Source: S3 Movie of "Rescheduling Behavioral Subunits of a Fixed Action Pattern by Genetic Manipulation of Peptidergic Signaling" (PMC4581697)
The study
The authors study pupal ecdysis in Drosophila melanogaster, a stereotyped sequence of body movements triggered by ecdysis triggering hormone. They manipulate groups of peptide-releasing neurons in the central nervous system and record behaviour.

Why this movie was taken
It belongs to a test of artificially activating CAMB neurons, a small group in abdominal neuromeres 1-4 that co-express CCAP, allatostatin CC, MIP and bursicon. The animal is Pburs-Gal4>UAS-TRPM8 (labelled CAMB>TRPM8); TRPM8 is a cation channel opened by cooling. One prepupa, with its puparium removed, lies in halocarbon oil on a heating/chilling plate and is filmed through a dissection microscope. There is no fluorescent marker and neurons are not visible. Conditions are stated to match a companion movie: rostral end to the right, about 3 min equilibration at 24°C, then cooling to 18°C. The protocol returns animals to 24°C after about 10 min; whether and when this happens here is not stated. Playback is 30x real time; the printed clock runs to about 24 min 52 s. A letter "E" overlaid late in the movie is not explained. No scale is given.

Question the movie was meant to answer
Does the animal's movement or body shape change during the temperature protocol, and if so when and how?

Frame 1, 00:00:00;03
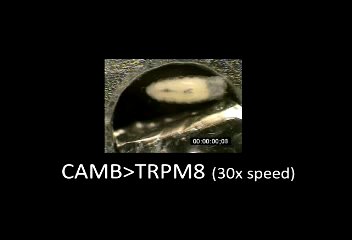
The animal is a late prepupa, apparently at rest, its abdominal body wall muscles controlled by motor circuits in the ventral nervous system. Normally, Inka cells on the tracheae release ETH, which acts on central peptide neurons, including CCAP cells. From other work, ETH sets off pre-ecdysis, with sustained lifting of the tail segments and rolling contractions that travel forward and alternate between left and right. Vigorous side-to-side swings then follow, also travelling forward, which push hemolymph into the front of the body and evert the head; later movements help elongate the legs and wings (PMC8331185).

The experiment asks whether the CAMB neurons can drive some of this program when cooling opens TRPM8 and depolarises them, presumably releasing bursicon, CCAP, MIP and allatostatin CC. Mammalian TRPM8 starts to open below about 26°C (PMC2683941), so if the transgene is a mammalian one, 24°C is a weak-activation state, not a fully closed one. The opening minutes still serve as the animal's own baseline.

The body is now long and nearly straight, with a tapered tail, and no everted head is recognisable, consistent with a pre-ecdysis stage. The opaque trunk is probably packed with fat body, while the translucent rostral end probably has less tissue beneath its cuticle. The dark midline marks could be gut contents or gas; I cannot tell which. One frame cannot show whether the muscles are contracting, and neuronal activity must be inferred from behaviour.

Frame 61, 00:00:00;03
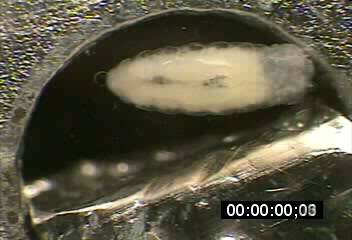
The prepupa has not visibly changed: the view only enlarges from title card to full frame, with essentially no time elapsed on the clock. The trunk keeps its straight, tapered form and the midline marks stay in place relative to the body, so this is still the starting posture, before the stated cooling should open TRPM8 in the CAMB neurons.

The larger view does show the anatomy better. The abdomen has a scalloped, translucent margin around its opaque interior, probably segmental folds of body wall and cuticle overlying fat body. These folds and the tail tip are useful landmarks, because contraction of the segmental muscles should shorten or bend them, and pressure-driven hemolymph flow should reshape the clear rostral end. That end still shows no recognisable everted head, which supports the pre-ecdysis reading. Stillness across these frames cannot show that the motor circuits are silent.

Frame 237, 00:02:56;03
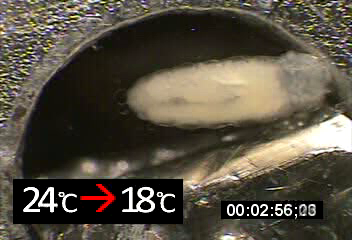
The prepupa passes its 24°C baseline without sustained swinging or head eversion, but its body wall muscles are not entirely silent. Between about 02:27 and 02:33 one flank flattens, hollows at mid-trunk and then dips nearer the rostral end, and the outline is smooth again by 02:39. Contraction of successive segments on one side, moving headward, probably produces this single shallow wave. It comes before cooling is marked, so it is spontaneous, or driven by the small TRPM8 current that may flow at 24°C.

For the rest of the three minutes the whole body shifts gradually headward and tilts slightly, but tail and rostral end move together, and the body keeps roughly the same length and taper. Sustained longitudinal muscle contraction would have shortened or bent it, so slow drift or settling in the oil fits better.

The midline marks change somewhat in appearance, the rostral mark becoming fainter. A slight roll, gut movement or focus could each explain this.

From about 02:54 the overlay marks cooling from 24 towards 18°C. TRPM8 should open further as the tissue cools, so the isolated wave and the drift belong to the baseline. They set a caution: a single weak bend after cooling is not by itself evidence of CAMB activation.

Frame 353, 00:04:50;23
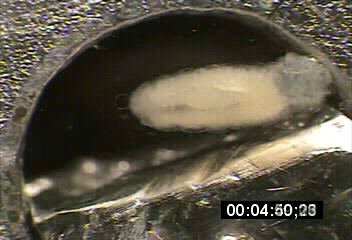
The prepupa's body wall shows only weak muscle activity in the first two minutes of marked cooling, and nothing yet resembles vigorous ecdysis swinging. About one minute in, near 04:00, the abdomen bows slightly toward one flank and its tail end draws a little headward. The tail stays drawn in until about 04:25 and then partly relaxes, while the rostral end stays nearly in place. That small, reversible shortening fits weak contraction of abdominal longitudinal muscles better than whole-body drift, although a slight roll could mimic it. It is slower than the brief wave seen before cooling but no larger.

By 04:50 the opaque trunk has dipped and narrowed just behind the translucent rostral end, leaving a step between them. Local contraction, a bend at the junction or small shifts of fat body and hemolymph could each produce this. The head has not visibly everted.

TRPM8 is probably opening further and depolarising the CAMB neurons as the tissue cools, so peptide-driven modulation of motor circuits is plausible. Because a wave of similar size occurred at 24°C, spontaneous movement or a direct effect of cold is an equally good reading here, and this animal alone cannot separate them.

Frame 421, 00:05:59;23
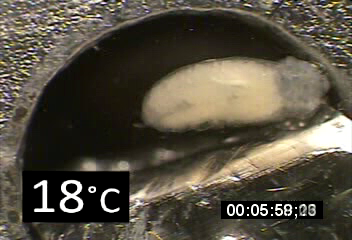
The prepupa now bends and then shortens, its clearest body wall activity so far. Little changes until about 05:14. By 05:26 the abdomen bows, its tail turning to one side and the opposite flank bulging, with almost no loss of length. Between about 05:34 and 05:59 the tail draws headward while the rostral end stays nearly in place, leaving a shorter, rounder trunk. The scalloped margin smooths along the convex flank, as expected if muscles contract on the concave side and stretch the other.

Shortening probably raises internal pressure and presses fat body and hemolymph forward, since the trunk now fills out against the translucent end and the earlier step has softened. The head has not visibly everted, and one bend is not rhythmic swinging.

The overlay reads plain 18°C from about 05:56, three minutes after cooling was first marked, so the tissue probably cooled along a gradual ramp. The timing fits TRPM8-driven peptide release from CAMB neurons, but direct cold effects or spontaneous movement remain possible.

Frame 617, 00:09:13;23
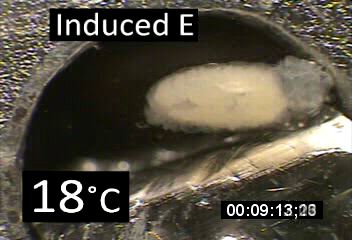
The prepupa's abdomen now swings to both sides, the movement expected of the ecdysis motor program. It relaxes and lengthens around 06:31, curls strongly to one flank by 07:04, has its tail toward the opposite flank by 07:37, is nearly straight around 08:10, and is turned back toward the first side by 09:13. The body wall crumples on the inner flank and smooths on the outer, as alternating left and right contraction of longitudinal muscles would produce. A notch in one flank at 08:40 is probably a local segmental contraction, perhaps part of a travelling wave. A thin clear film follows the tail, possibly loosened cuticle.

"Induced E" appears by 07:04, probably the authors' label for induced ecdysis. CAMB peptides probably release or drive the swing-generating circuit minutes after cooling, but excluding direct cold effects or coincident natural ecdysis needs controls. The translucent end shows no clear head eversion, so swinging has not visibly achieved it. Sparse sampling prevents measuring the rhythm.

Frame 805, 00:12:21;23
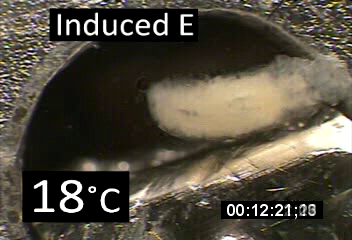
The ecdysis motor program settles into regular alternation at 18°C, and one swing abruptly drives tissue into the rostral end, probably everting or beginning to evert the head. The abdomen bends to one flank around 09:40, to the other by 10:34 with a deep notch on the inner side, curls most strongly back to the first side by 11:22, and is turned the opposite way again by 12:16. Each reversal takes roughly 50 seconds and a full cycle roughly 100. Within a swing the inner-flank hollow moves from tail toward head. The switching concave flank fits alternating left-right waves of muscle contraction.

Up to about 11:10 the opaque trunk meets the clear end at a sharp border. As the strongest curl builds, pale tissue crosses that border between about 11:13 and 11:19, and it stays there through 12:21 as the clear end itself reaches farther forward. A change this sudden and lasting is what head eversion should look like: abdominal compression forces hemolymph and fat body forward past a threshold. In the companion movie, with all CCAP neurons activated, opaque tissue enters the clear end just as abruptly during a strong swing, in an animal described as everting its head. Here the outline of the head is less distinct, so eversion may be partial.

Sustained swinging makes a brief spontaneous movement less likely. CAMB peptides could be maintaining the circuit, or triggering a program that then runs itself; continuous cooling cannot separate these.

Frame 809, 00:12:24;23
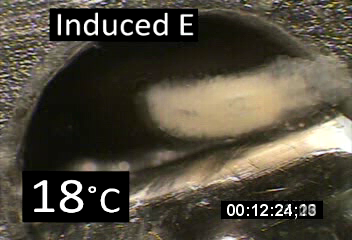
The prepupa does not visibly move over these three seconds at 18°C. The abdomen keeps the same short, blunt-tailed, slightly bowed posture, the midline marks stay in place within the trunk, and the pale tissue in the rostral end has neither advanced nor withdrawn. The softer body outline is a loss of image sharpness, not a change in the body wall.

Two matching samples this close together suggest that the abdominal muscles are holding their shortening, or resting briefly between swings, although a quick movement that returned to the same posture could be missed. The forward tissue staying put fits hemolymph pressure being maintained, or tissue that has already settled there, but three seconds cannot separate these. The pause is too short to suggest that the CAMB-induced program has ended, and head eversion still cannot be confirmed.

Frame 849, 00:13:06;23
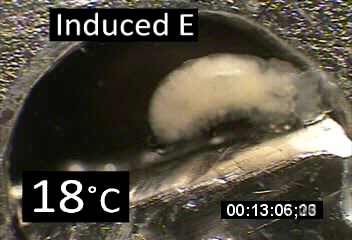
The abdomen completes a relaxation and then a strong one-sided bend, so the brief stillness in the last note was a lull between swings, not the end of the motor program. From 12:24 to about 12:45 the abdominal muscles relax, and the blunt tail extends backward into a taper. By 12:51 the tail starts turning toward one flank, and by 13:06 the trunk is a tight arc, crumpled along its inner side and smooth along the outer. Longitudinal muscles on the inner flank probably contract while their opposite partners are stretched. The bend builds over roughly 20 seconds. The midline marks fade as it forms, so the body may also roll.

The pale tissue in the rostral end persists through the relaxation, arguing against its depending on a continuously shortened abdomen. At the peak of the bend its border with the trunk softens, consistent with compression pushing fat body and hemolymph forward. The clear tip does not advance, and no everted head is distinct.

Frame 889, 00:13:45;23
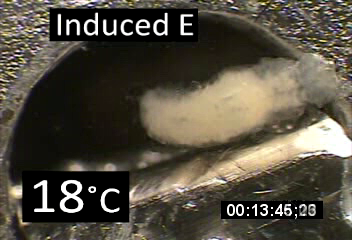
The ecdysis motor program now runs a full reversal, with the abdomen passing from a tight bend on one flank to a bend on the other in about 39 seconds. The reversal is ordered along the body. By 13:12 the deepest part of the inner-flank fold has moved headward, and it stays near the front of the trunk while the tail straightens through 13:24. This fits a one-sided contraction travelling forward as posterior segments relax, the pattern described for normal ecdysis swings, although passive unbending or roll could contribute. The trunk is long and nearly straight by 13:33. The opposite muscles then probably take over, since by 13:45 the tail has turned the other way, with the new inner flank crumpled and the stretched one smooth.

The midline marks reappear as the bend releases, supporting roll or bending as the reason they faded. The clear rostral end shifts sideways and looks broader, perhaps from pressure or rotation. Pale tissue remains within it, but no everted head is distinct.

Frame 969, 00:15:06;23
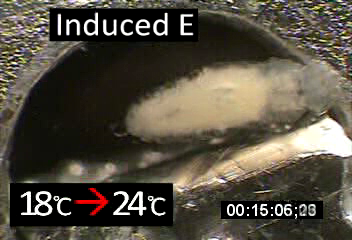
The ecdysis motor program completes another reversal at 18°C, then the abdomen relaxes just as rewarming begins. As in the previous swing, the inner-flank fold shifts headward, from mid-abdomen to just behind the rostral end by 13:57, while the tail frees itself and extends into a taper by 14:12. This repeat strengthens the case for a forward-travelling, one-sided contraction. The opposite muscles then probably take over: the tail turns to the other flank by 14:24 and the body bows that way, shallowly, through 14:51. A clear film stands off the posterior flank at 14:12, supporting loosened cuticle.

By 15:06 the abdomen is longer and tapered again. Similar relaxations occurred at 18°C, so this one cannot be credited to TRPM8 closing. The ramp now tests whether swinging needs continued CAMB activation; released peptides could outlast it. Pale tissue remains in the rostral end, with no distinct everted head.

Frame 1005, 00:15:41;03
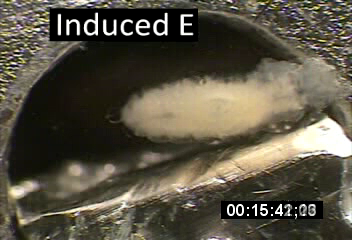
The abdominal motor program is now weak: over about 35 seconds of rewarming, the prepupa makes no tight bend or full reversal. The body wall is not silent. The trunk stays long and tapered until about 15:18, small indentations appear along both flanks between 15:24 and 15:36, and by 15:41 the tail has turned slightly and the trunk is fuller, bowed gently toward one flank. Weak local segmental contractions and a shallow one-sided contraction probably produce this, though slight roll could contribute. As the bow forms, the sharp border with the rostral end softens, consistent with abdominal pressure pressing fat body and hemolymph against it; no everted head is distinct.

TRPM8 closing could be withdrawing excitation from the CAMB neurons. However, the last tight bend was near 13:57 and the next was already shallow before the ramp was marked, so fading may have begun at 18°C, or this may be another lull. Peptides already released could sustain the residual movement.

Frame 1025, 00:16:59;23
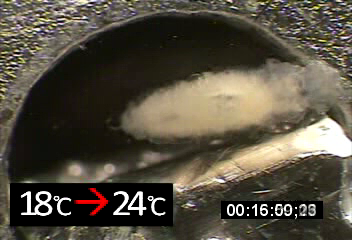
The abdominal motor program stays weak as rewarming continues: over these 18 seconds the prepupa makes no swing or tight bend. From 15:41 to about 15:55 the trunk holds its full, gently bowed shape with only slight adjustments, probably low residual muscle tone or weak segmental contraction. By 15:59 the trunk is slimmer and straighter, its tail tapers and turns slightly toward one flank, and the scalloped margin is less marked. The abdominal muscles have probably relaxed on the whole, with a weak one-sided contraction turning the tail, although roll could contribute.

The "Induced E" label disappears at about 15:55, suggesting that the authors judged the induced bout over. That fits TRPM8 closing and the CAMB neurons losing their drive, with any released peptides waning. Because the weakening may have begun at 18°C, a program running to its own end remains possible, and so short an interval could also be a lull between contractions. Pale tissue stays in the rostral end despite this relaxation, so it does not depend on continued abdominal pressure; no crisp head outline is distinct.

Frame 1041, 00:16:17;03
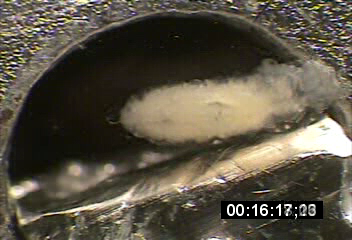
The abdominal motor circuit is still producing ordered, low-amplitude waves during rewarming, and they alternate between flanks. The trunk starts slim and tapered, and by about 16:01 its tail is turned to one flank with a shallow hollow along that side. By 16:05 a hollow dents the opposite flank behind mid-body. It lies farther forward by 16:08 and near the rostral border by 16:11, while the tail swings slightly. By 16:14 to 16:17 the hollow has nearly gone, leaving a smooth, full trunk. One-sided contraction of successive segments, moving headward, probably produces this. It resembles the earlier induced swings without their tight curl, and the switch of sides takes only about ten seconds where it took most of a minute at 18°C, although roll may contribute.

The wave-generating circuit therefore outlasts the "Induced E" label, perhaps because TRPM8 closes gradually or released peptides persist. Shallow forward-travelling waves that alternate left and right are also what pre-ecdysis looks like in other work (PMC8331185), so the natural program could already be contributing. Pale tissue remains rostrally, with no distinct head outline.

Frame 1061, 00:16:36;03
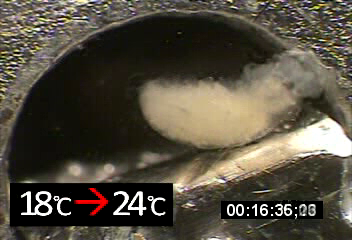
The abdominal motor program regains strength during rewarming: the prepupa makes a tight one-sided bend again, comparable to those at 18°C. Little happens until about 16:23, with the trunk slim and tapered. By 16:26 one flank indents near mid-body, and by 16:29 this has become a broader hollow. By 16:32 the tail is drawn sharply headward and the hollow lies just behind the rostral end. By 16:36 the tail curves toward that flank, while the opposite one is stretched smooth. Strong contraction of longitudinal muscles on the inner side, again spreading headward, probably produces this within about ten seconds.

The trunk now merges with the pale tissue rostrally and the clear end tilts toward the inner flank, consistent with compression, though no everted head is distinct.

The weak movement of the first rewarming minute was therefore a lull, not the end of motor activity. Incomplete TRPM8 closure, lingering peptides, a self-sustaining circuit or onset of natural ecdysis behaviour could each explain the renewed vigour.

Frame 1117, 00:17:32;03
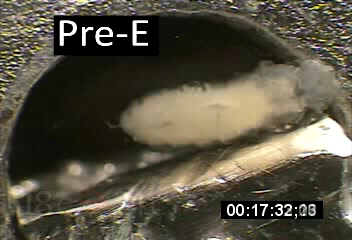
The abdominal motor circuit releases its tight contraction, then bends the body the other way and relaxes again, so patterned activity continues through rewarming. The curl holds until about 16:44. By 16:56 the abdomen has lengthened, its tail points slightly toward the opposite flank, and that flank is shallowly hollowed just behind the rostral end. The first flank dips again around 17:08, and by 17:23 the body bows clearly the other way, with a deeper hollow on the second flank, probably from one-sided segmental contraction. It is nearly straight and tapered again by 17:32. The waves are now shallow, but they keep changing sides every 15 seconds or so.

"Pre-E" appears by 17:14, probably the authors' label for natural pre-ecdysis. Shallow alternating waves fit that label, since natural pre-ecdysis consists of rolling contractions that switch sides (PMC8331185). If so, endogenous ETH signalling may now be starting the normal sequence, and CAMB activation had elicited ecdysis-like swings, and probably head eversion, out of order. The rewarming overlay is still shown on and off, so the ramp is probably not finished and residual CAMB drive could still contribute.

The pale tissue persists rostrally through both tight bends and relaxations. A shift that stays put this long fits a head everted during the induced bout better than tissue squeezed forward for a moment, though no crisp head outline can be made out.

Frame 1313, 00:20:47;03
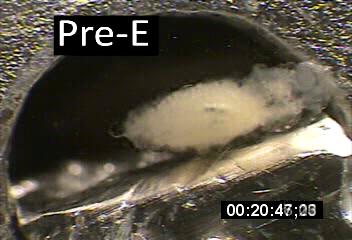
The prepupa now runs a regular, low-amplitude rhythm: shallow waves of body wall contraction that alternate between the two flanks. One flank hollows around 17:36, 18:18, 19:03, 19:47 and 20:35, and the other around 17:51, 18:39, 19:23 and 20:08, so a full left-right cycle takes about 45 seconds. The hollows tend to travel from the posterior trunk toward the rostral end, as expected if one-sided contraction passes from segment to segment. The tail draws in briefly and stretches out again with the waves, and the abdomen stays mostly long and tapered, never curling tightly.

This fits the authors' apparent "Pre-E" label well. From other work, natural pre-ecdysis combines lifting of the tail segments with rolling contractions that move forward and switch sides, set off by ETH (PMC8331185). The rhythm is about twice as fast as the induced swings and far shallower, so it is a different motor pattern, not simply the induced bout dying away. The temperature overlay is gone after about 18:03, so most cold-driven TRPM8 current should have ceased, yet the animal moves far more than in its opening 24°C baseline. Endogenous ETH is the likely cause, although lingering CAMB peptides remain possible.

Pale rostral tissue stays in place without clear advance, and no distinct head outline is resolved.

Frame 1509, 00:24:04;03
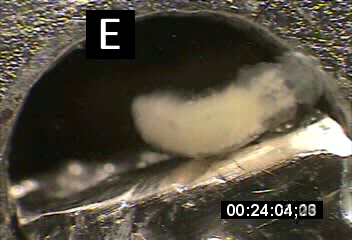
The prepupa switches from shallow rolling to a second bout of strong swinging, probably its own natural ecdysis. The shallow waves keep alternating until about 22:40, hollowing one flank around 20:56 and 21:44 and the other around 21:26 and 22:14. Then, within about six seconds, the abdomen contracts into a tight arc by 22:47, as the authors' label changes to "E". It holds this bend until about 23:11, crumpled along one flank and smooth along the other, and flips to the opposite flank by 23:17. That side stays contracted, easing and tightening once, until about 23:41. The abdomen then swings to the first side by 23:53 and back again by 24:04, so alternation speeds up after a slow start. Alternating contraction of left and right longitudinal muscles would produce this.

The switch is sudden, as in other work, where pre-ecdysis bouts give way abruptly to swings (PMC8331185). With no cooling marked, TRPM8 current is probably small, so endogenous ETH probably recruits the CAMB and other peptide neurons. The resemblance to the induced swings suggests that cooling drove the same motor circuit early, without replacing the later natural sequence. Lingering induced peptides are now a weaker explanation.

The tail stays blunt through the strong bends, probably from abdominal shortening or withdrawal from loosened cuticle. No everted head is distinct.

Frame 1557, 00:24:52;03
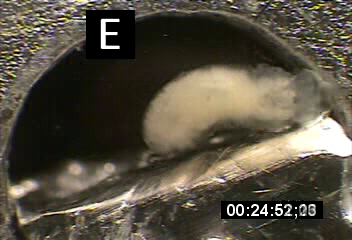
The prepupa's natural ecdysis program, if the "E" label means that, now runs as a regular left-right alternation. The abdomen bends to one flank at 24:04, curls tightly to the other by 24:19, and repeats the pair at 24:34 and 24:52, so each full cycle takes about 30 seconds. After the first bend the hollow moves headward while the tail straightens. By 24:43 the opposite flank is already notched farther back, so the next contraction probably starts in posterior segments before the previous one finishes anteriorly. This supports alternating, forward-travelling waves.

The induced swings at 18°C took about 100 seconds per cycle, so this bout is about three times faster. Warming by 6°C would speed most neurons and muscles less than that, so temperature is probably not the whole cause. Fuller recruitment of peptide neurons by ETH could supply the rest.

The clear rostral end tilts with the swings, but matching phases show no clear tissue advance or distinct head outline. If the head everted during the induced bout, these swings have no eversion left to perform. The clip ends with swinging under way, and CAMB involvement in both bouts remains inferred from behaviour.

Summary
Peptide-releasing CAMB neurons can modulate motor circuits that contract abdominal muscles; their activity here is inferred from behaviour. At 24°C the prepupa mostly drifted, apart from one shallow body wall wave near 02:30. Cooling was marked from 02:54. A weak shortening appeared near 04:00 and a clear bend by 05:26. Between 07:04 and 13:57 the abdomen swung to both flanks, settling into cycles of about 100 seconds, probably because TRPM8 depolarised the CAMB neurons. One-sided contractions travelled headward. Between 11:13 and 11:19, during a strong curl, pale tissue abruptly entered the rostral end and stayed, which is probably head eversion, perhaps partial, since no crisp head outline was resolved.

Rewarming was marked from about 15:04. Bends became shallow, but a tight one returned at 16:36. From about 17:14, under "Pre-E", shallow forward-travelling waves alternated between flanks about every 45 seconds per cycle. Strong swinging began abruptly by 22:47 under "E", probably natural ecdysis, and reached cycles of about 30 seconds by 24:52. The cooling-induced bout therefore seems to recruit the ecdysis motor circuit early, without preventing the later natural sequence.

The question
Yes, movement and body shape change, and the movie shows this clearly. The straight, tapered baseline body (00:00 to 02:54), with one brief shallow wave, begins weak movement about a minute after cooling is marked, bends by 05:26 and swings side to side by 07:04 to 07:37. Frames at 09:13, 11:18 and 13:45 show bending and shortening, and the rostral end fills with pale tissue by 11:19. Activity is weak for the first minute of rewarming, peaks in a tight bend at 16:36, continues as shallow alternating waves from about 17:14, and returns as strong alternation from 22:47 to 24:52.

The cause is only partly answered. Timing fits CAMB activation, but one animal without a cooled control cannot exclude cold effects, and the labels "Induced E", "Pre-E" and "E" are the authors' judgements.

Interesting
1. The ecdysis-like bout, including probable head eversion, precedes the "Pre-E" phase, and a second bout follows. The companion animal, with all CCAP neurons activated, shows the same order. CAMB activation may enter the program midway without using it up or resetting it. Moderately sure. Test by cooling at different stages, with TRPM8-less controls and calcium imaging of ETH-responsive neurons.

2. Strong bending returns about 90 seconds into marked rewarming (16:36), after a weak minute. Lingering peptides, slow channel closure, a self-sustaining circuit or early natural pre-ecdysis could explain it. Low confidence in any one. Test by measuring tissue temperature and CAMB activity together, and by removing individual peptides or their receptors.

3. A full swing cycle took about 100 seconds at 18°C but about 30 late on. A threefold change over 6°C is more than temperature alone usually gives, and the shallow "Pre-E" waves, mostly after the rewarming marker ended, ran at about 45 seconds, so ETH may also set the pace by recruiting more neurons. The difference is clear but rests on few cycles in one animal. Test by filming natural ecdysis at 18 and 24°C, and CAMB activation at 24°C with a light-gated channel.

